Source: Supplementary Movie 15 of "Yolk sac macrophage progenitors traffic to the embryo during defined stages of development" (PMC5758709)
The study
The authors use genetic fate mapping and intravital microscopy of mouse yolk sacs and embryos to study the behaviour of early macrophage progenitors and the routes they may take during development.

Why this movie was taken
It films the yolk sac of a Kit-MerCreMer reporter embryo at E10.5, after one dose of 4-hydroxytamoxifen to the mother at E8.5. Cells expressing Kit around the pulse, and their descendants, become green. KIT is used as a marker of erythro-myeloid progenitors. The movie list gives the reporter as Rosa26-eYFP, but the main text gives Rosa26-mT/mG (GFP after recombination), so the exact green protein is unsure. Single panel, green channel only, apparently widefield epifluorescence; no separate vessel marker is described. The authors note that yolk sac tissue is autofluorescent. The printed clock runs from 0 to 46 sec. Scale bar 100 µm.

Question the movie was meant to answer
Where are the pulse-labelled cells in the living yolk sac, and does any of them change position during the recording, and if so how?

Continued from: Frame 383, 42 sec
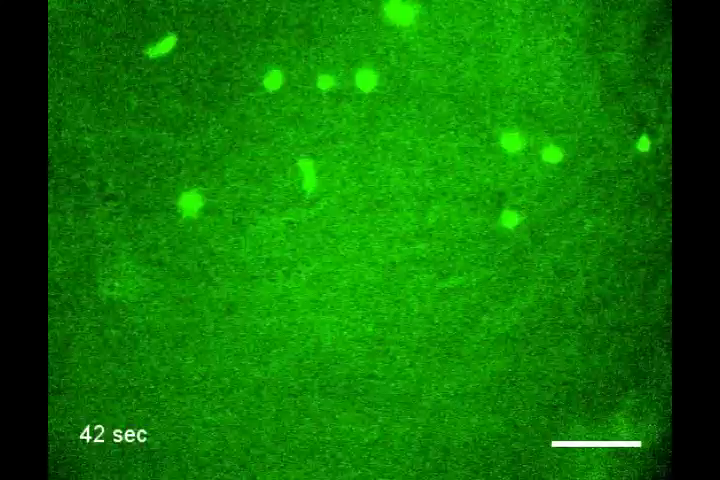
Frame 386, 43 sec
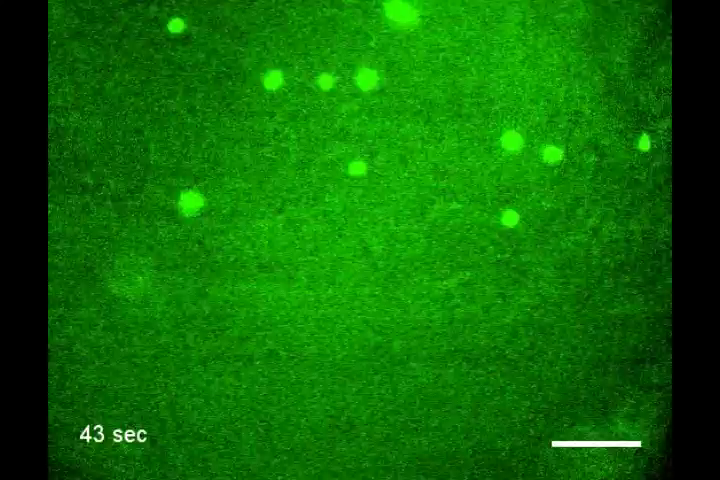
Blood flow probably carries the bent labelled cell about 55 µm on toward the close pair. It now lies roughly 95 µm below the row's rightmost cell, close to where cells passed at 8, 18, 20 and 35 sec. This repeated appearance at nearly the same place makes a shared vessel very likely, although none is marked. The cell has changed from about 40 µm long to a compact, slightly oval body. Its earlier shape was therefore temporary, from motion blur or squeezing through a curve, and was not a stable spread or crawling form.

The upper-left cell probably moves about 30 µm toward the upper edge and also rounds up, consistent with slower flow. The faint left ring advances by nearly another 10 µm, so its slow movement is steady and not a flicker of focus.

The anchored nine keep their spacing to within 1–2 µm, with no detachment or detectable crawling.

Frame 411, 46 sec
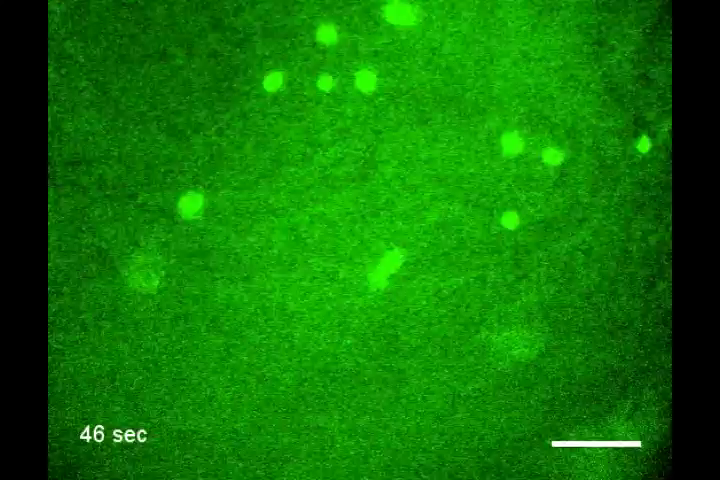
Blood flow carries labelled cells at very unequal speeds up to this point. The compact cell below the row of three probably moves about 95 µm into the gap, 80 µm to just above the close pair, then stretches beyond the pair before leaving by late 44 sec, the sequence seen repeatedly since the first seconds. A blurred passer nearby runs on the lower route instead: it lies below the right-hand group's lower cell at 43 sec and leaves at the right-hand edge.

The upper-left cell advances in every view, about 170 µm in three seconds, slowing from near 90 to about 30 µm/s, and now lies just above the row. Such motion fits slow, pulsatile flow, possibly with wall contact, not crawling.

Two large defocused cells appear below at 45 sec and are probably the streak and blurred body seen at 46 sec. The left ring sharpens as it creeps about 20 µm more, then slows; in all it has moved about 50 µm since 40 sec. That favours a labelled cell in very slow flow or rolling along a wall over autofluorescent tissue. The anchored nine persist with about 2 µm of drift; 46 seconds cannot exclude slow crawling.

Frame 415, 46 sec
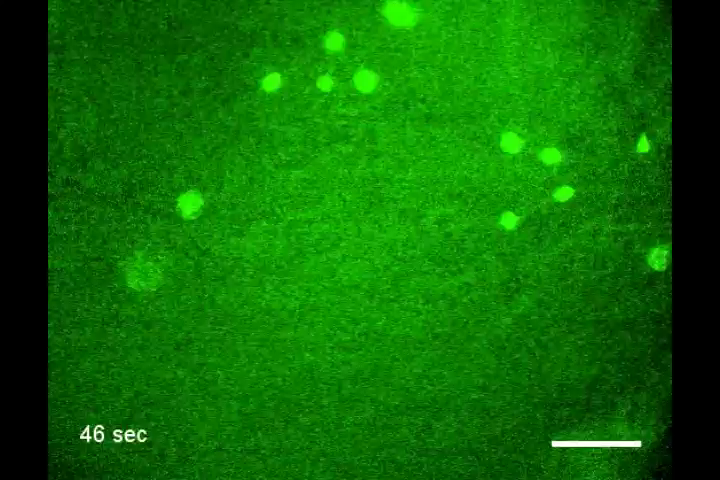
A final fast phase of blood flow probably carries both lower labelled cells onward within the last clock second. The streaked cell is gone, and a compact oval one lies below the close pair, about 215 µm away; the defocused body is replaced by a sharper, ring-like cell at the right-hand edge of view, roughly 185 µm on. Both jumps repeat earlier routes: cells took nearly the same bend below the right-hand group at 13, 26 and 30 sec, and sharpened toward the same edge at 31 and 36 sec. That makes swapped identities unlikely, though a newcomer remains possible, and crawling cannot explain either jump.

The upper cell moves only about 12 µm, downward toward the row, again fitting slower local flow or wall contact. The left ring moves 3 µm at most, so after its earlier advance it has probably come almost to rest, as a cell in halting flow or in contact with a wall might.

The anchored nine stay within about 2 µm. Pulse-labelled cells therefore include stationary ones and probably blood-borne ones, though the label alone cannot say which are still progenitors.

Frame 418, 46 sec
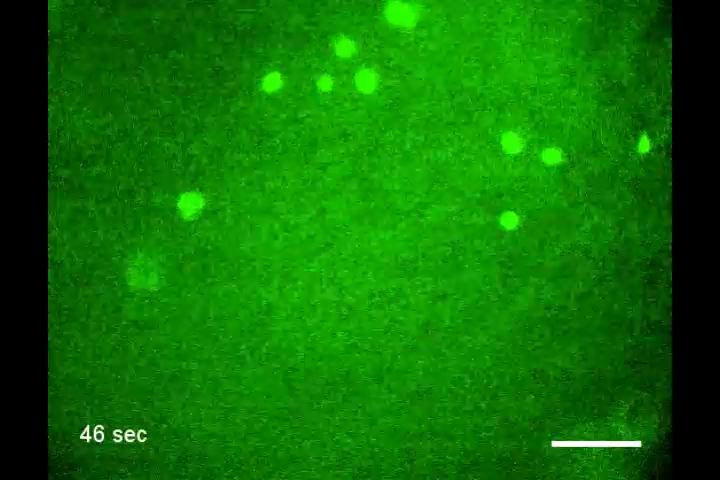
Blood flow probably clears both fast-moving labelled cells within the last clock second. The oval cell below the close pair and the ring-like cell at the right-hand edge of view are gone, and neither reappears elsewhere. The first shows no sign of lodging beside the anchored cells. The second probably just left the field.

The upper cell stays visible and advances only about 14 µm, obliquely down toward the row's rightmost cell. A step this small while the others vanish supports slower local flow or wall contact, but is still far too fast for crawling.

The anchored nine keep their spacing to within 1–2 µm, and the left ring is also still. The movie thus ends with labelled cells probably circulating among stationary ones. It does not show where the passing cells go, or whether they are macrophage progenitors or other descendants.

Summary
The E10.5 mouse yolk sac holds two behavioural groups of cells descended from Kit-expressing cells: nearly stationary ones and ones probably carried by blood. Nine rounded cells stay in view for all 46 seconds, sharing tissue movements that include a jump of about 25 µm at 13 sec, so they probably sit in tissue or on vessel walls. Other labelled cells cross repeatedly, with only short quiet spells, all from the left or lower edge toward the right. Their successive positions trace a branching pattern: an upper route past the row of three and the close pair, and a lower stream that divides, one branch passing below the right-hand group and the other farther down. Steps of about 80–270 µm in 0.4 sec, often 200–400 µm/s and sometimes faster, and the alternation of compact and streaked cells fit heart-driven flow. Slower cells move at upper left from 37 to 46 sec.

Two bodies do not fit either group neatly. The row's leftmost cell slips about 13 µm relative to its neighbours, mostly between 23 and 36 sec. The faint left ring stays put until about 40 sec, creeps some 50 µm by 45 sec, then nearly stops. It is therefore probably a defocused labelled cell, unless another replaced it.

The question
Largely answered for position, partly for mechanism. Labelled cells lie scattered in the yolk sac and some change position. Most of the nine stay put at 0, 20, 23, 42 and 46 sec, whereas the 20 sec streak, gone by 23 sec, and the cell beside the isolated one at 42 sec, gone by 46 sec, represent the passers. Their speed rules out crawling and fits passive transport in blood; the authors give over 200 µm/s as the mean for flowing cells in their experiments. Vessels are unmarked, so a position inside them is inferred from speed, one-way travel and repeated routes. The movie does not identify progenitors or macrophages, show cells entering or leaving blood, or reveal their destination. Slow crawling remains untested, and about 2.5 images per second is probably too slow to resolve single heartbeats.

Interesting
First, at least six labelled cells pass below the row of three and on past the close pair, at 5–6, 7–9, 17–19, 20–22, 34–36 and 43–44 sec, through nearly the same positions in the same order. I am confident of a shared vessel. Several of the nine lie beside these routes, so they could be wall-attached or just outside the vessel. Labelling endothelium or injecting a plasma dye, with faster imaging, would separate these.

Second, the upper-left cell slows from near 90 to about 30 µm/s and the left ring creeps at about 10 µm/s while others clear the view. Slow local flow or rolling along the wall could explain both; confidence is high that they are slower, low about adhesion. Tracking them against unlabelled red cells or plasma beads, then blocking selectins or integrins, would test this.

Third, the row's leftmost cell shifts gradually and then stays. It could be creeping or rolling along endothelium, but this is fast for macrophage crawling, and local tissue deformation or changing focus is possible, though its neighbours barely move. I am fairly sure of the shift, unsure of its cause. Longer confocal imaging with endothelial and macrophage markers, such as Cx3cr1 reporters, would test it.

